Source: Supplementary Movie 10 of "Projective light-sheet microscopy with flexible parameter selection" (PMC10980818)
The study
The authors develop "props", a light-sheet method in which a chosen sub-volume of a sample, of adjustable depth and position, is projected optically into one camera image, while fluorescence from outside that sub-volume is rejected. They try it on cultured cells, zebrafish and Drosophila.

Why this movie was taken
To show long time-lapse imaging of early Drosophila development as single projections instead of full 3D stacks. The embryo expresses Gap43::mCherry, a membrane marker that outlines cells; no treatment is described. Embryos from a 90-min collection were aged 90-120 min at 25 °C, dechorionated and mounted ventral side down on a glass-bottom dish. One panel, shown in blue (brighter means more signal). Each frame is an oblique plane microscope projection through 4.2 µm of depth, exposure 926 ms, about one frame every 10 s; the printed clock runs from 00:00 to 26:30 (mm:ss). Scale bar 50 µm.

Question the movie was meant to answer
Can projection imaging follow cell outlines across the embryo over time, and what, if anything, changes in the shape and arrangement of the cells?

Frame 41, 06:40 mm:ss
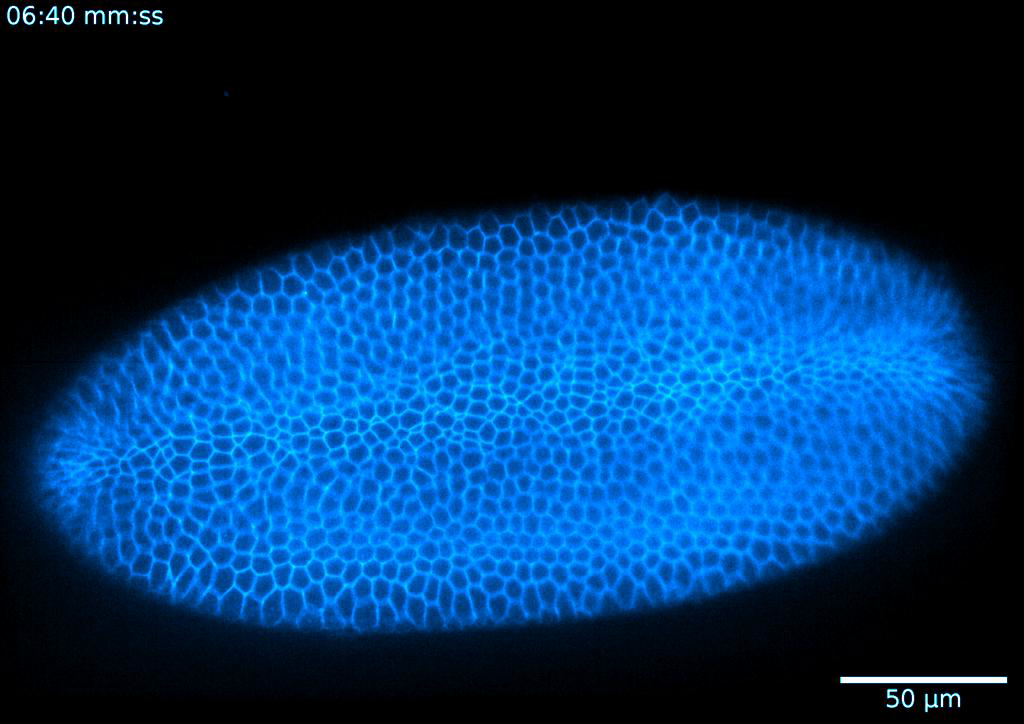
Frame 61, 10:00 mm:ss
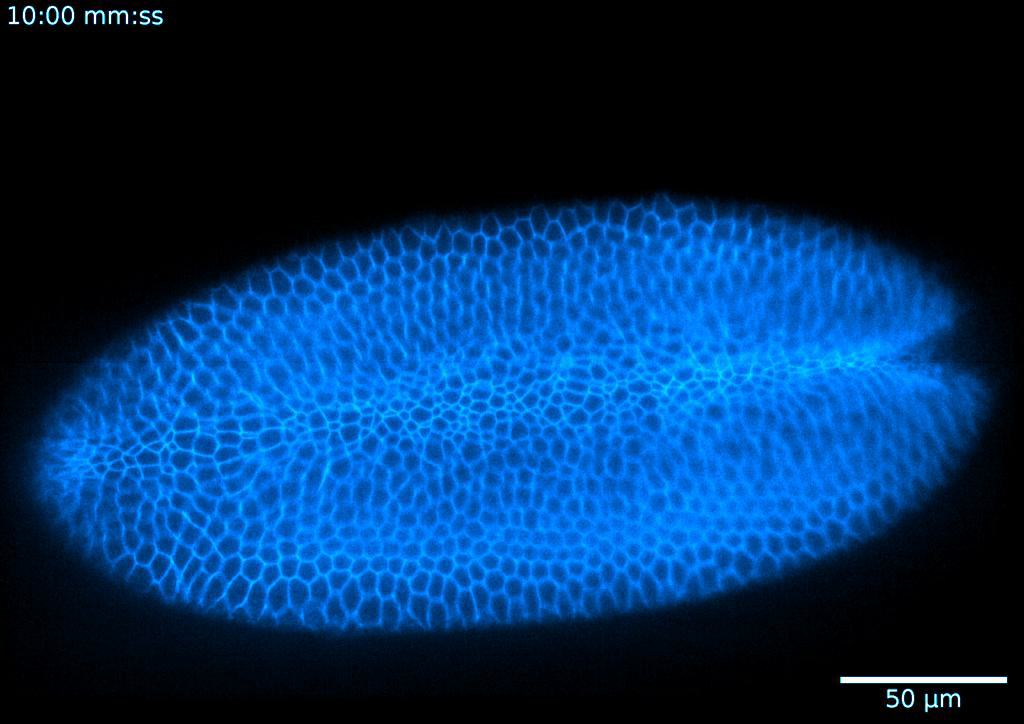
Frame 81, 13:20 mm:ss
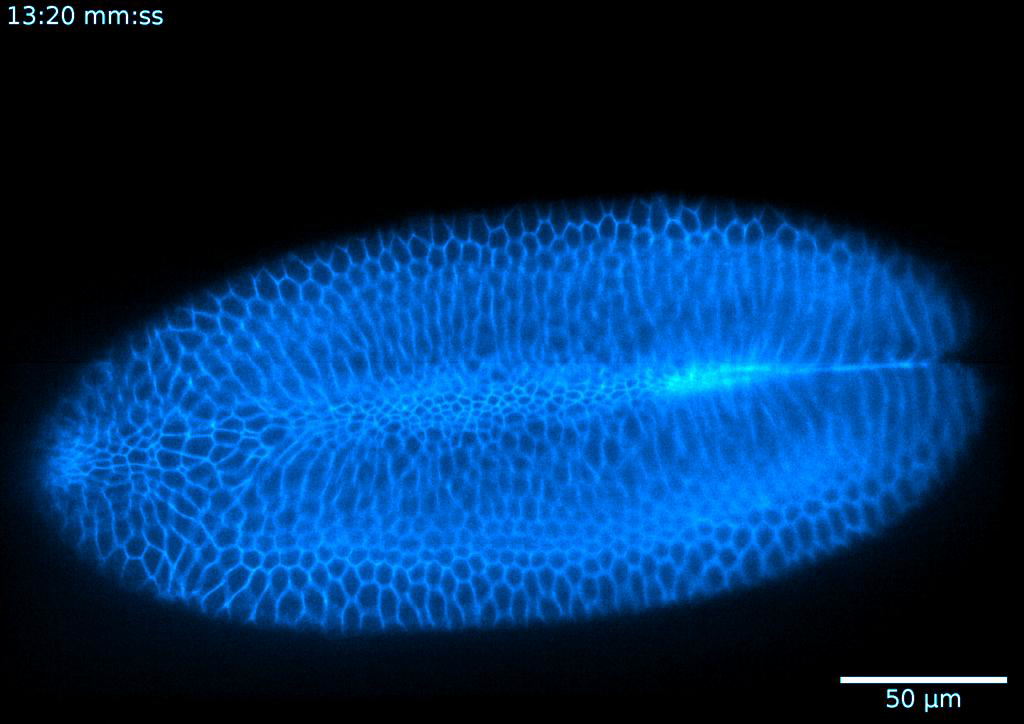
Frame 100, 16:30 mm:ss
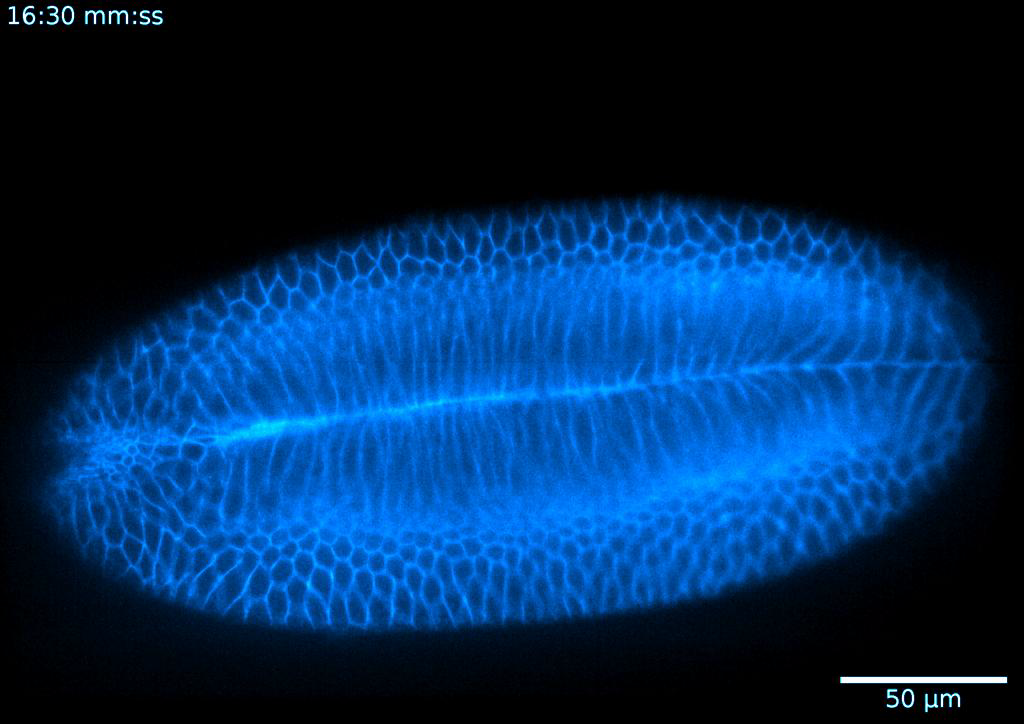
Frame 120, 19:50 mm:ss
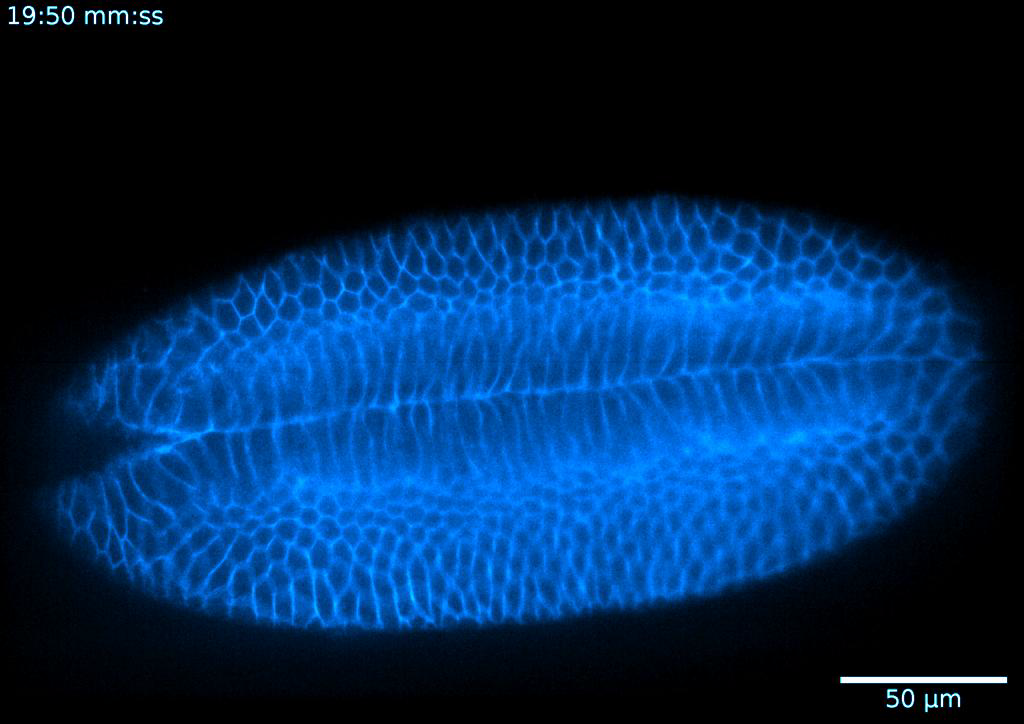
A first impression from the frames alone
A few large midline cells are stretched lengthwise between two contracting domains, then vanish. Seen: while cells on both sides get smaller, a small group on the same midline stays large, becomes lens-shaped along the axis, and by frames 91-96 is reduced to a short, nearly single-file chain linking the furrow tip to the terminal cluster. It is no longer visible by about frame 105. Flank cells stretch across the axis at the same time, so these cells have the opposite orientation. Inference: they may be a non-contractile or late boundary domain pulled from both ends. Their loss could be passive engulfment or a late, fast constriction. Their identity is not known from this marker.

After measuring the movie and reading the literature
A midline patch lengthens before fly furrow closes
In one fly embryo, as the belly midline folds, a small patch of cells between the main furrow and the front-end cluster does not shrink like its neighbours but lengthens for about ten minutes and then disappears within about two; why it does so was not tested.

The cause was not tested. No cuts, fate markers or same-embryo myosin exist in these movies, and the single independent check of lengthwise stretch went against it.

What is seen is firm for one embryo. Between the shrinking ventral strip and the crowded cluster at the last-folding end lies a midline patch that behaves differently. Of ten tracked cells, picked because most looked large, 10 of 10 lengthened along the axis, 9 of 10 gained area and 8 of 10 became more elongated between frames 21 and 80; only 3 of 10 narrowed. The unselected 18 cells show the same median trend but include small cells. Strip cells halved in area and flank cells stretched across the axis. The distance from terminal cluster to strip edge grew 28%.

The ending is mixed. At their last measured frame 6 of 10 cells were smaller than at the start, 4 of 10 were not, and 3 of 10 had begun shrinking before the fold arrived. One cell, 582, was still tracked at frame 112. Single file appears only at frames 98-101, and the patch is covered by about frame 105. Because Movie 10 is a fixed slab, tissue leaving the slab could add to the loss.

Movie 4, a myosin embryo, tests contractility. Its last-folding end bears the cephalic fold and so is anterior. Raw gap myosin to frame 128 stays near 97-106, while trunk peaks at 171 and the terminal cluster at 212. But the flank reference dims, so relative to it the gap rises about 19-44% before folding. During folding it reaches 1.3 times the start in the posterior half and 1.6 times in the anterior half, against 1.8 for the trunk average. Posterior gap cells stay larger than strip cells, while anterior ones shrink from 53 to 29 um2. Flow shows slight lengthening only at the strip border and shortening beyond it. Thus lower contractility before folding has support; stretch does not repeat; delayed constriction remains possible, especially anteriorly.

The best account, about 55%, is a weakly contractile stretch lengthened between two contracting domains and then carried in. Pulling, squeezing from the flanks and identity are inference.

The source paper uses Movie 10 to show data saving and measures none of this. The nearest paper opened models tension and compression at the furrow ends but treats myosin as uniform along the axis. Constriction around artificially weakened zones is also known. What is left as new is a description of one natural site, from one membrane embryo and one myosin embryo.

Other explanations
1. Delayed mesoderm with late constriction (25%). For: 6 of 10 end smaller than at f21, 3 of 10 start before the fold; anterior gap myosin in Movie 4 reaches 1.6x. Against: 9 of 10 first gain area for about 10 min; 4 of 10 never fall below their starting area; the rise coincides with folding, which stacks surfaces.
2. Optical-section effect (15%): Movie 10 is a fixed 4.2 um slab through a curved, sinking surface, so area differences may partly be depth. Against: individually followed outlines and a tissue-scale distance both lengthen. It cannot be excluded for the final disappearance.
3. DV squeezing by converging flanks. For: Fierling model; DV spread of the group falls. Against: only 3 of 10 cells narrow. Not separable from pulling without cuts.
4. Pre-division rounding (<5%): no division seen in the frames viewed; lens shape.

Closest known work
NEAREST: PMC9187723 (Fierling 2022, passages opened): model gives net compression at the anterior and posterior mesoderm ends, DV-directed compression just beyond them, AP tension anchored at polar caps, and furrow propagation to the poles. Same: mechanics at the furrow ends. Differs: states myosin and constriction are uniform along AP; no enlarged-cell gap before a second contractile domain in passages read. LEFT AS NEW: only the description of a natural lengthening patch (one embryo) and a lower-myosin gap (another embryo).
PMC8284804 (opened): constriction chains cross or wrap zones of artificially lowered contractility with expanded cells; same principle, induced.
PMC7054018 (review, opened): AP tension leaves midline cells elongated along AP.
PMC4846315 (opened): quantification limited to central 180 um.
PMC9262390 (opened): mesoderm invagination orients divisions in dorsal head cells.
PMC3774731 (opened): assumes non-contractile cells at the AP ends.
PMC12527948, PMC12527943: abstract openings only.

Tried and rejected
Drift or splicing as cause: no. Shrinkage in step with neighbours: rejected by tracks to f80 (9 of 10 gain area). Myosin equal to the trunk before folding: rejected in Movie 4; equal rise during folding is NOT rejected for the anterior half. Lengthwise stretch in Movie 4: tested by flow and by cell shape, came out weak or against. Movie 4 cell areas use fixed windows, 5-14 gap cells, noisy because nuclei and membranes mix; scale was first wrong, corrected in a check. Cephalic fold in the main movie: not convincingly seen. Movies 6 and 7 not opened. My first draft gave the myosin rise at passage as 30-35% in one place; the correct values are 29% and 60%.

